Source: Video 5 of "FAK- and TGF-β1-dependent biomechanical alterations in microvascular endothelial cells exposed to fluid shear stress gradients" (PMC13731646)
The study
The authors use an impinging flow jet to expose monolayers of human microvascular endothelial cells to spatial gradients of shear stress, and measure how the cells move and how hard they pull on their substrate.

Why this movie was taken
It tests the roles of focal adhesion kinase (FAK) and ROCK-driven actomyosin contractility. HMEC-1 (human dermal microvascular) cells sit on a 3 kPa hydrogel containing fluorescent beads. Rows: vehicle control (top), 10 µM Y-27632, a ROCK inhibitor (middle), 5 µM PF-573228, a FAK inhibitor (bottom; printed "PF-537228"). Drugs were added 2 h before filming. Columns: phase contrast; cell displacement vectors (blue arrows, scaled 30x), inset cell speed in µm/h; traction stress calculated from bead displacement (blue low to yellow high, 0-50 Pa), inset strain energy. No flow 0-5 h, flow (3 mL/min) 5-25 h, no flow 25-30 h; one frame per 10 min. Only the lower-right quarter of the field is shown: the jet centre is at each panel's upper-left corner and flow runs radially outward. Contours are 185 µm apart. Scale bar 300 µm.

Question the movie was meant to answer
Does inhibiting ROCK or FAK change cell speed, direction of movement or traction stress before, during or after flow, and if so how?

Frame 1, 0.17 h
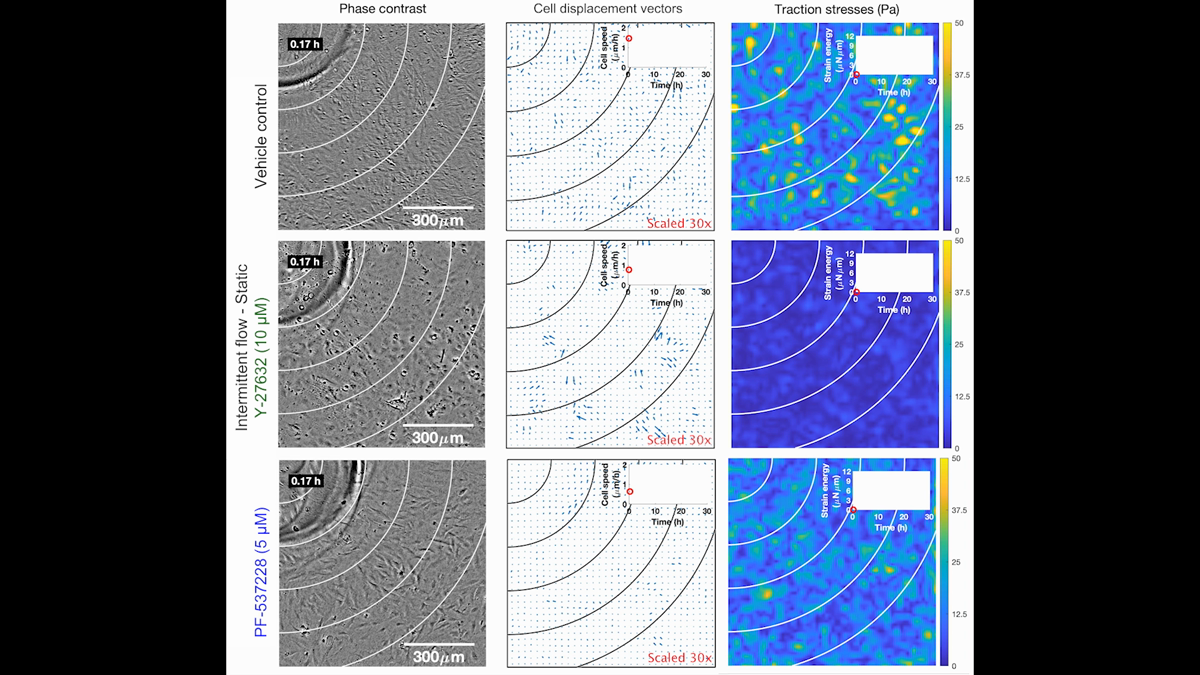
Endothelial cells line vessels as a sheet, joined by cadherin junctions and anchored through integrin focal adhesions. Myosin II pulls on actin linked to those adhesions, and the force reaches the soft gel as traction. ROCK sustains this pull by promoting myosin light-chain phosphorylation, while FAK signals at the adhesions, governing their turnover and, in other endothelial work, responses to shear. The jet will soon impose a spatial gradient of shear, testing whether cells need contractility or FAK signalling to respond to it.

At 0.17 h there is no flow, so the differences between rows reflect baseline state after 2 h in drug. Control cells pull in scattered patches reaching about 50 Pa and jostle at roughly 1.5 µm/h with no shared direction, as expected without a directional cue. ROCK-inhibited cells have almost lost traction everywhere, consistent with myosin relaxation, yet small local groups still move, averaging about 0.8 µm/h; protrusion probably needs little of this force. FAK-inhibited cells keep intermediate traction but are the slowest, about 0.6 µm/h, and many look spindle-shaped; slower adhesion turnover could explain this. Strain energy reads near zero in every row, even over the control's hot spots, so this first point probably does not report real contractile work.

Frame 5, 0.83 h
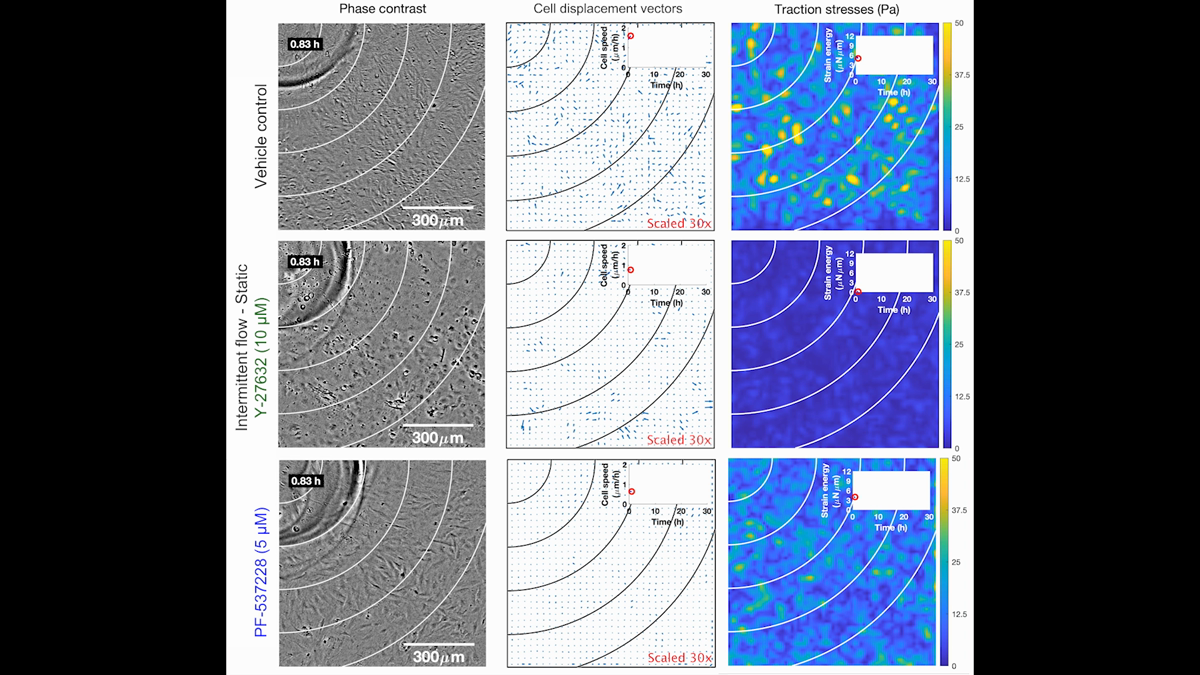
The monolayers are still at rest without flow, and the baseline differences between treatments hold. Strain energy now reads about 5 in control, about 4 with the FAK inhibitor and near zero with ROCK blocked. This supports treating the first near-zero values as a starting-point artefact, except in the ROCK-inhibited layer, where cells really do little contractile work on the gel.

In control cells, several strong traction patches persist for the 40 min while others, mainly toward the outer edge, fade or brighten. At about 1.6 µm/h, cells travel only about 1 µm in that time, so these changes probably reflect actomyosin and adhesions tightening or relaxing in place.

Force and speed do not track together. FAK-inhibited cells keep most of the strain energy yet stay slowest, near 0.6 µm/h, perhaps because adhesions release slowly. ROCK-inhibited cells barely pull but move slightly faster, with motion flickering between small groups. No layer shows a shared direction.

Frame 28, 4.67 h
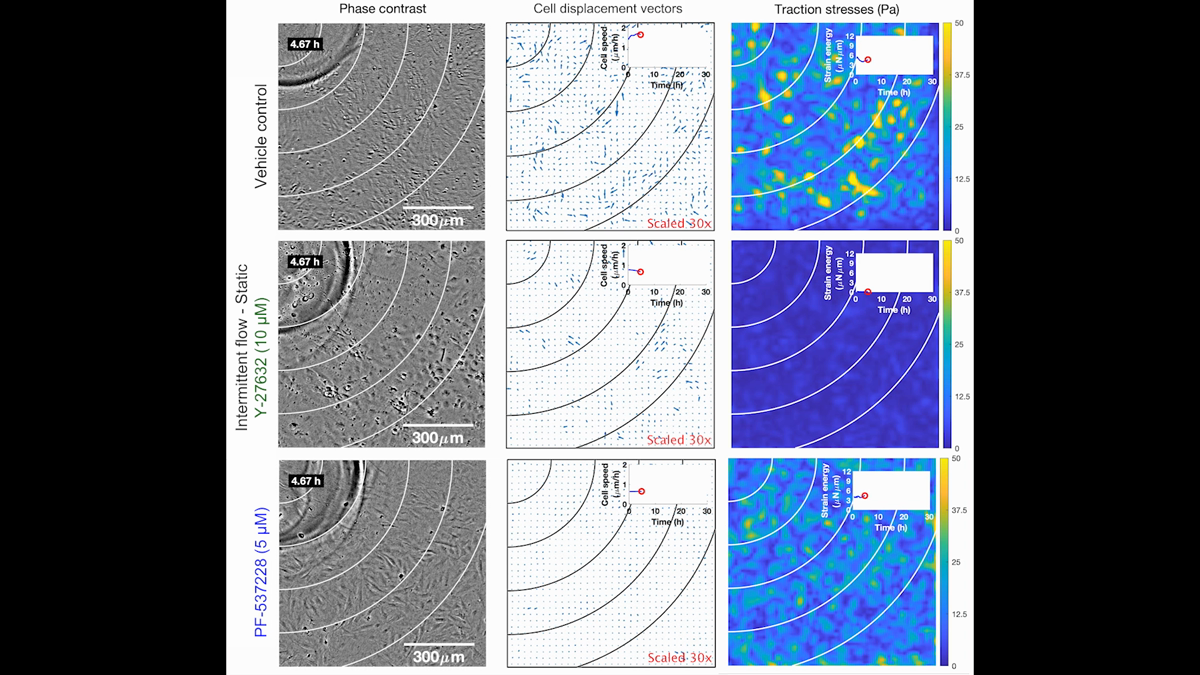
The control monolayer keeps remodelling its contractile forces at rest. Its traction hot spots thin out by about 2 h and then return, several clustering in the outer part of the field, while strain energy dips slightly and recovers to roughly 4.5. At about 1.7 µm/h, cells cover only some 6 µm in this interval, so most of the redistribution probably comes from actomyosin and adhesions strengthening or releasing locally. One strong site persists for about 3 h, suggesting that some adhesion groups stay loaded much longer than others.

ROCK-inhibited cells show no recovery of traction, so the drug's effect holds. Their speed drifts down from about 0.8 to 0.65 µm/h, nearly erasing their earlier lead over FAK-inhibited cells, which hold steady near 0.65 µm/h with strain energy around 4 to 4.5. Both inhibitors therefore leave cells similarly slow at very different force levels. Motion still lacks a consistent radial direction in every layer, providing the baseline for judging the response to flow.

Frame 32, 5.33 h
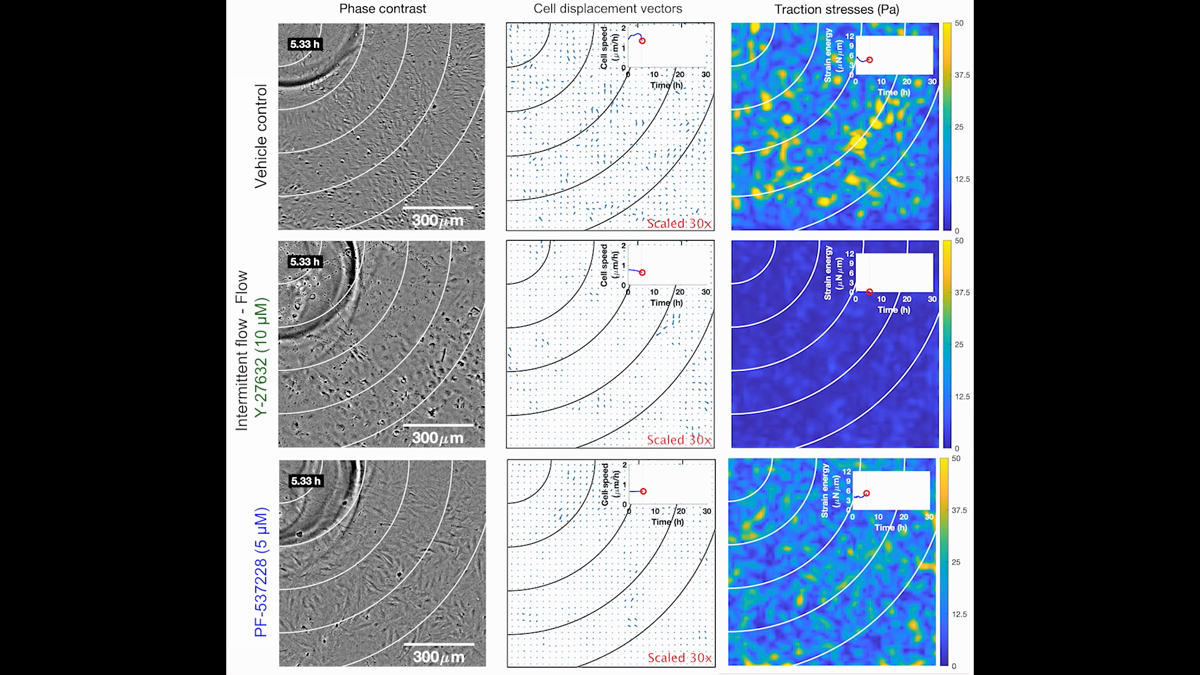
Flow has just begun, and the control cells respond by slowing from about 1.65 to 1.35 µm/h without yet choosing a radial direction. The fall starts around the switch itself, at 4.8-5.0 h, so the speed curve is probably smoothed and cannot time the response to better than about half an hour. Their traction jumps at 5.33 h: the long-lived strong site enlarges, new patches appear nearer the jet, and mean traction over the visible sheet rises about 15% in one time point, before the strain energy curve has moved from 4.5. In other endothelial work, shear sensed at junctions and integrins activates Rho signalling within minutes, so cells here are probably tightening existing actomyosin and adhesions.

FAK-inhibited cells also step up, with strain energy going from about 4.6 to 5.4 at an unchanged speed near 0.65 µm/h, so early force gain does not seem to need full FAK activity. ROCK-inhibited cells gain only about 0.5 Pa and stay near 0.6 µm/h, as expected if the gain needs ROCK. All three layers shift bodily by about 2-6 µm in the image at 5.17 h, so a stage or focus change accompanies flow onset and could supply part of these steps. Some rounded bodies vanish from the ROCK-inhibited layer, probably loosely attached cells or debris washed away.

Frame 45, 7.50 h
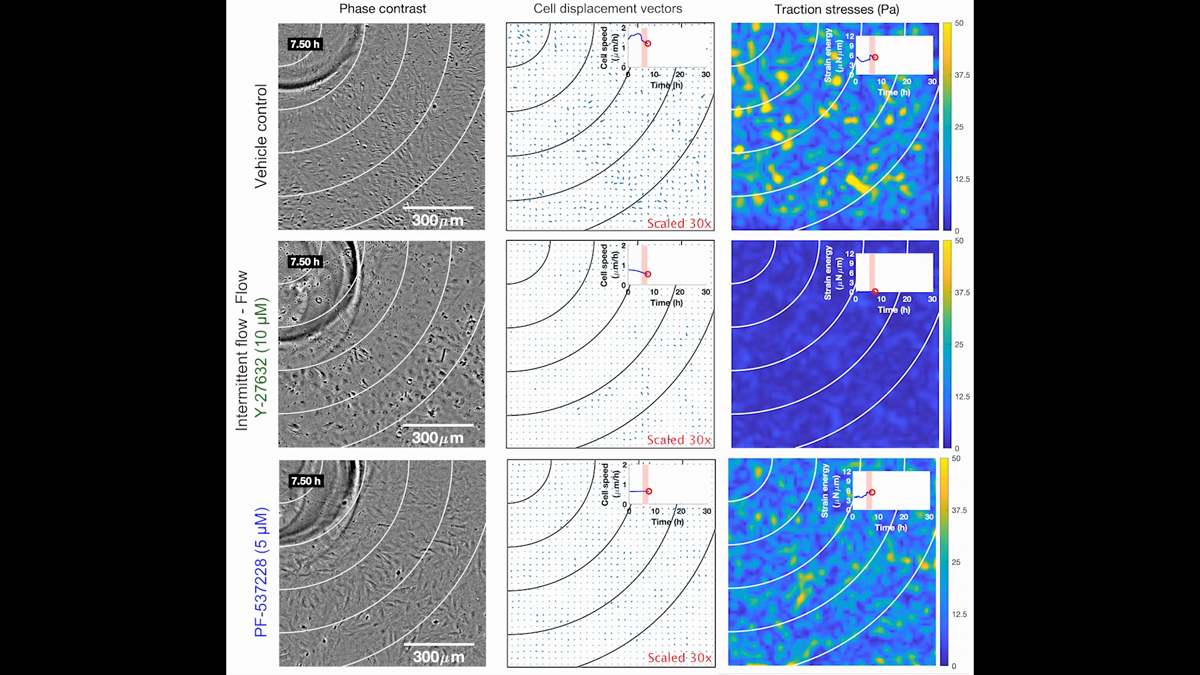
Control cells under flow keep slowing, from about 1.35 to 1.2 µm/h, while strain energy jumps from about 4.5 to 6 in one step at 5.50 h and then eases to about 5.4. Because the slowing has lasted two hours, a brief focus or stage shift at flow onset is an unlikely explanation for it. Cells are probably strengthening adhesions and actomyosin against shear, which would make them harder to displace.

The control layer also redistributes this load: its long-lived strong site shrinks and is largely lost by 7.5 h, while a neighbouring site farther out grows into an elongated band and strong patches gather nearer the jet. Adhesion groups therefore still release and reload. Cells that travel more than 8 µm go inward, against the flow, only slightly more often than outward, too small a difference to call a direction.

FAK-inhibited cells hold their early force gain, at about 5.5, with speed still near 0.63 µm/h, so maintaining it may not need full FAK activity. ROCK-inhibited cells still barely pull and slow to about 0.55 µm/h, becoming the slowest layer. That decline began before flow, so shear may not be its cause.

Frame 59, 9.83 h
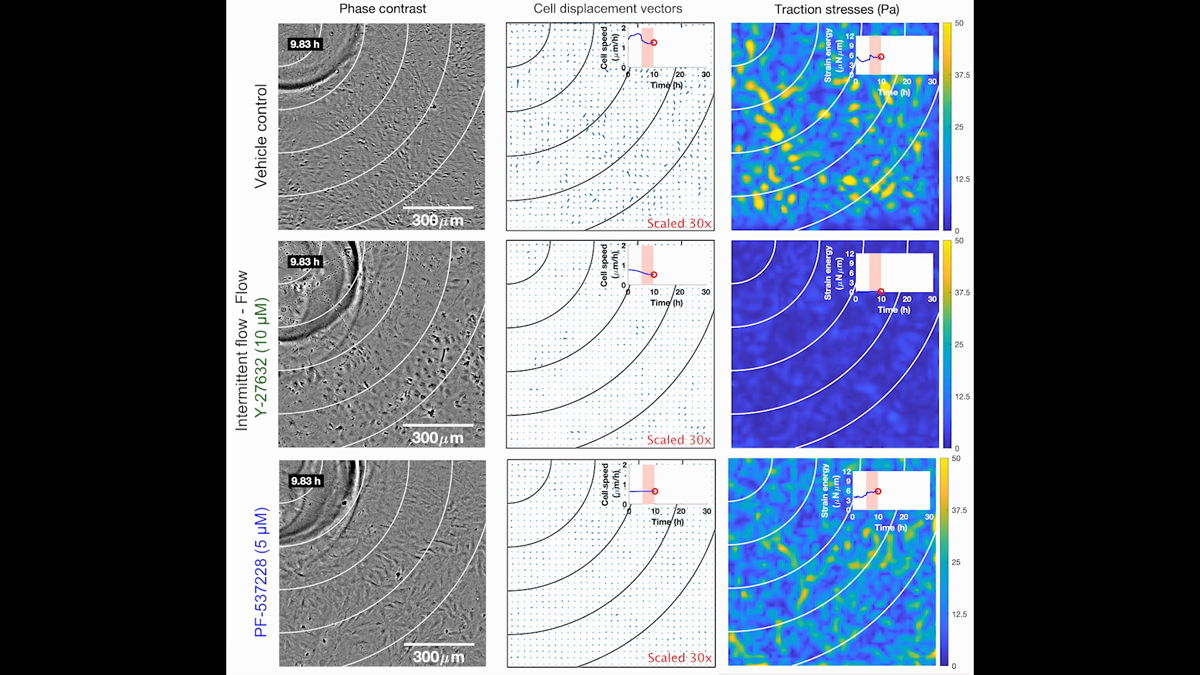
The control cells have stopped slowing and now look close to a new steady state under flow. Speed levels off and edges up to about 1.25 µm/h, still below the pre-flow 1.7, while strain energy holds near 5.4. Their contractile sites keep turning over: the elongated outer band is still strong at 7.83 h but has broken up by 8.33 h, when cells would have moved only about 0.6 µm, so adhesions or actomyosin probably released in place. Strong patches persist or build along a chain nearer the jet and return in the outer field.

A direction is starting to show in two layers. In control and ROCK-inhibited layers, cells that travel more than 8 µm go inward, against the flow, almost twice as often as outward (44 to 24 and 64 to 35), while before flow neither layer leaned inward. The bias is statistical: most cells still jitter in place. FAK-inhibited cells move little and show no inward lean.

FAK-inhibited cells continue to gain strain energy, from about 5.5 to nearly 6, matching or slightly exceeding control, yet stay near 0.63 µm/h. This strengthens the case that force gain under shear tolerates FAK inhibition, although slow drift unrelated to flow is possible. ROCK-inhibited cells remain almost without traction, and their decline in speed flattens near 0.5 µm/h.

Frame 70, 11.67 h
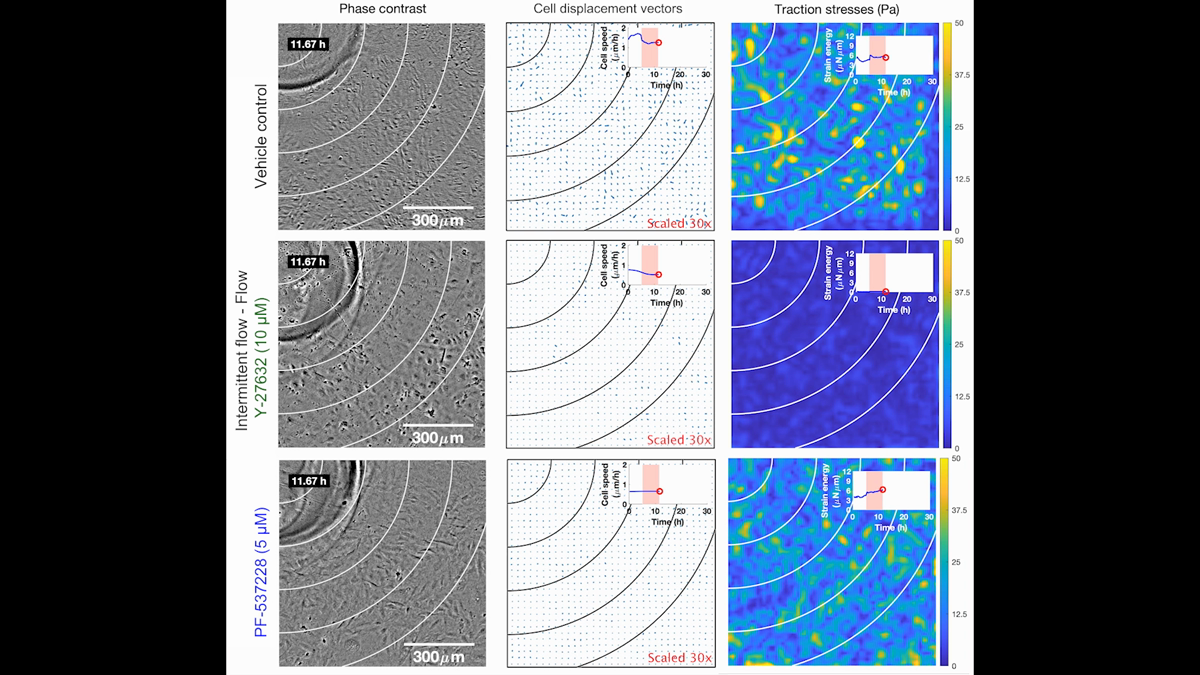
The control monolayer is holding a steady state under flow, in which individual adhesion groups load and release while total contractile work barely changes. Strain energy stays near 5.3 and speed near 1.25 µm/h, yet an outer cluster of strong traction at 10.17 h largely fades by 10.83 h. Meanwhile a compact site on the fourth contour forms by 11 h and keeps strengthening to 11.67 h. Cells would cover only about 0.8 µm in 40 min, so local actomyosin and adhesion turnover again explains this better than cell migration. The far-travelling control cells continue to go inward somewhat more often than outward.

ROCK-inhibited cells show this upstream bias more clearly: about 70% of those moving more than 8 µm head toward the jet, although the layer stays almost traction-free and near 0.5 µm/h. Sensing flow direction and biasing movement against it therefore does not seem to need normal pull.

FAK-inhibited cells diverge from the control plateau in force: their strain energy edges from about 6 to just above 6, now exceeding control, at an unchanged 0.63 µm/h. Slow adhesion release could let tension accumulate without helping cells advance, but drift remains possible. They show no inward lean.

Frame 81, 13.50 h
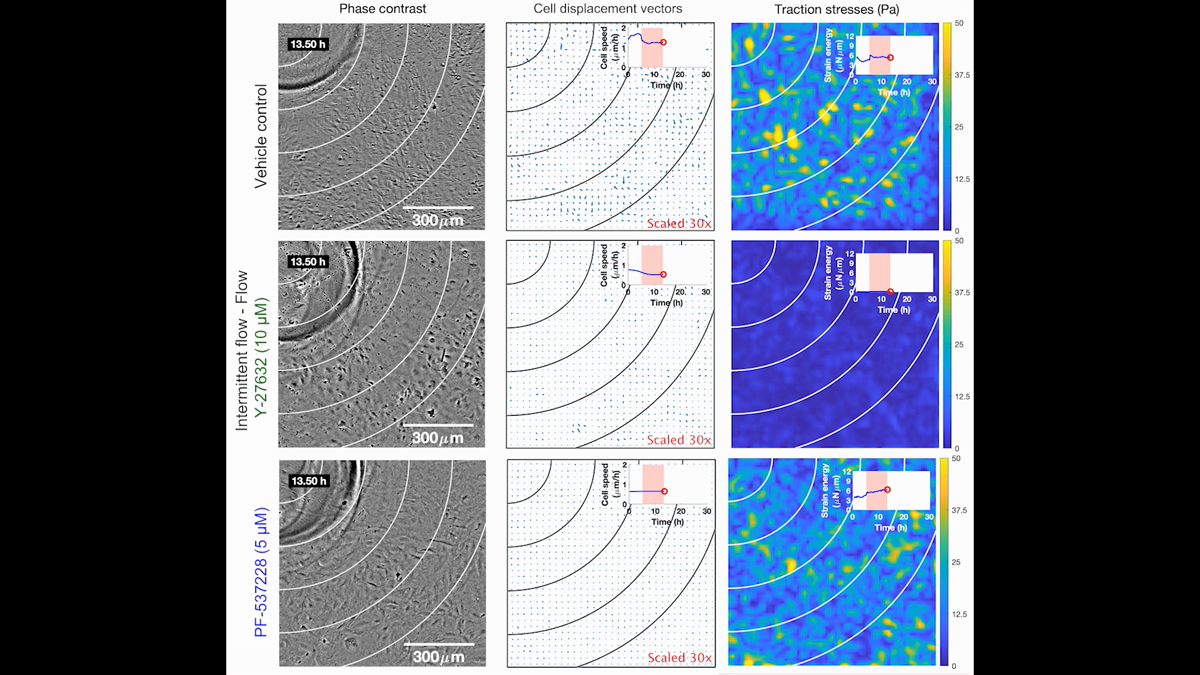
The control monolayer stays in its steady state under flow, holding some adhesion groups under load for hours. A compact site on the fourth contour, about 60 µm across, strengthens until about 13 h, dims by roughly a third at 13.50 h but stays the same strong spot. Since cells would move only about 0.4 µm in 20 min, partial release of tension in place is likely, not departure of the cell. A paired cluster on the third contour stays strong throughout, so total strain energy holds near 5.3 and speed near 1.3 µm/h. Far-travelling control cells lean weakly inward, toward the jet.

FAK-inhibited cells hold strain energy slightly above 6 at about 0.63 µm/h, so their rise is slowing, and they show no radial lean. ROCK-inhibited cells remain nearly traction-free near 0.5 µm/h, so the sheet still shows no ROCK-independent recovery of pull, yet those that move far still go inward about twice as often as outward.

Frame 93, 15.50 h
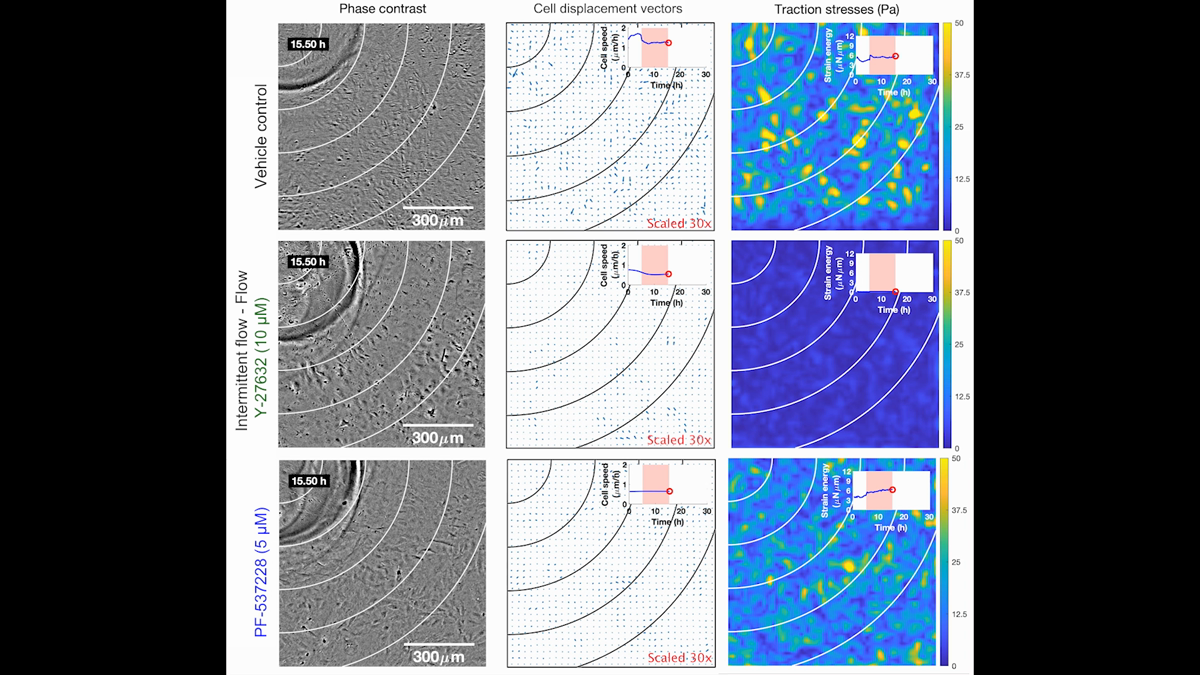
The control monolayer keeps its overall contractile output steady while transferring load between adhesion groups. In the paired cluster near the third contour, one member loses about half its traction between 13.67 and 14.17 h and the other fades over about two hours. The long-lived site on the fourth contour recovers its full strength from its dip and stays near 50 Pa through 15.50 h. Cells move at about 1.25 µm/h, so both changes probably reflect local actomyosin and adhesion turnover, and neighbouring groups evidently unload at different rates. Strain energy stays near 5.5.

Ten hours of flow have steered the sheet weakly: control cells that travel far continue to favour the inward, upstream direction (40 to 29), without any visible streaming.

FAK-inhibited cells also build a strong site just inside the fourth contour, and it persists past 15 h. They can evidently concentrate traction locally under the drug, although their speed stays near 0.63 µm/h, their movement has no radial bias and their strain energy has largely levelled off slightly above 6. ROCK-inhibited cells remain nearly traction-free at about 0.55 µm/h, yet most of their longer moves (62 of 85) go upstream.

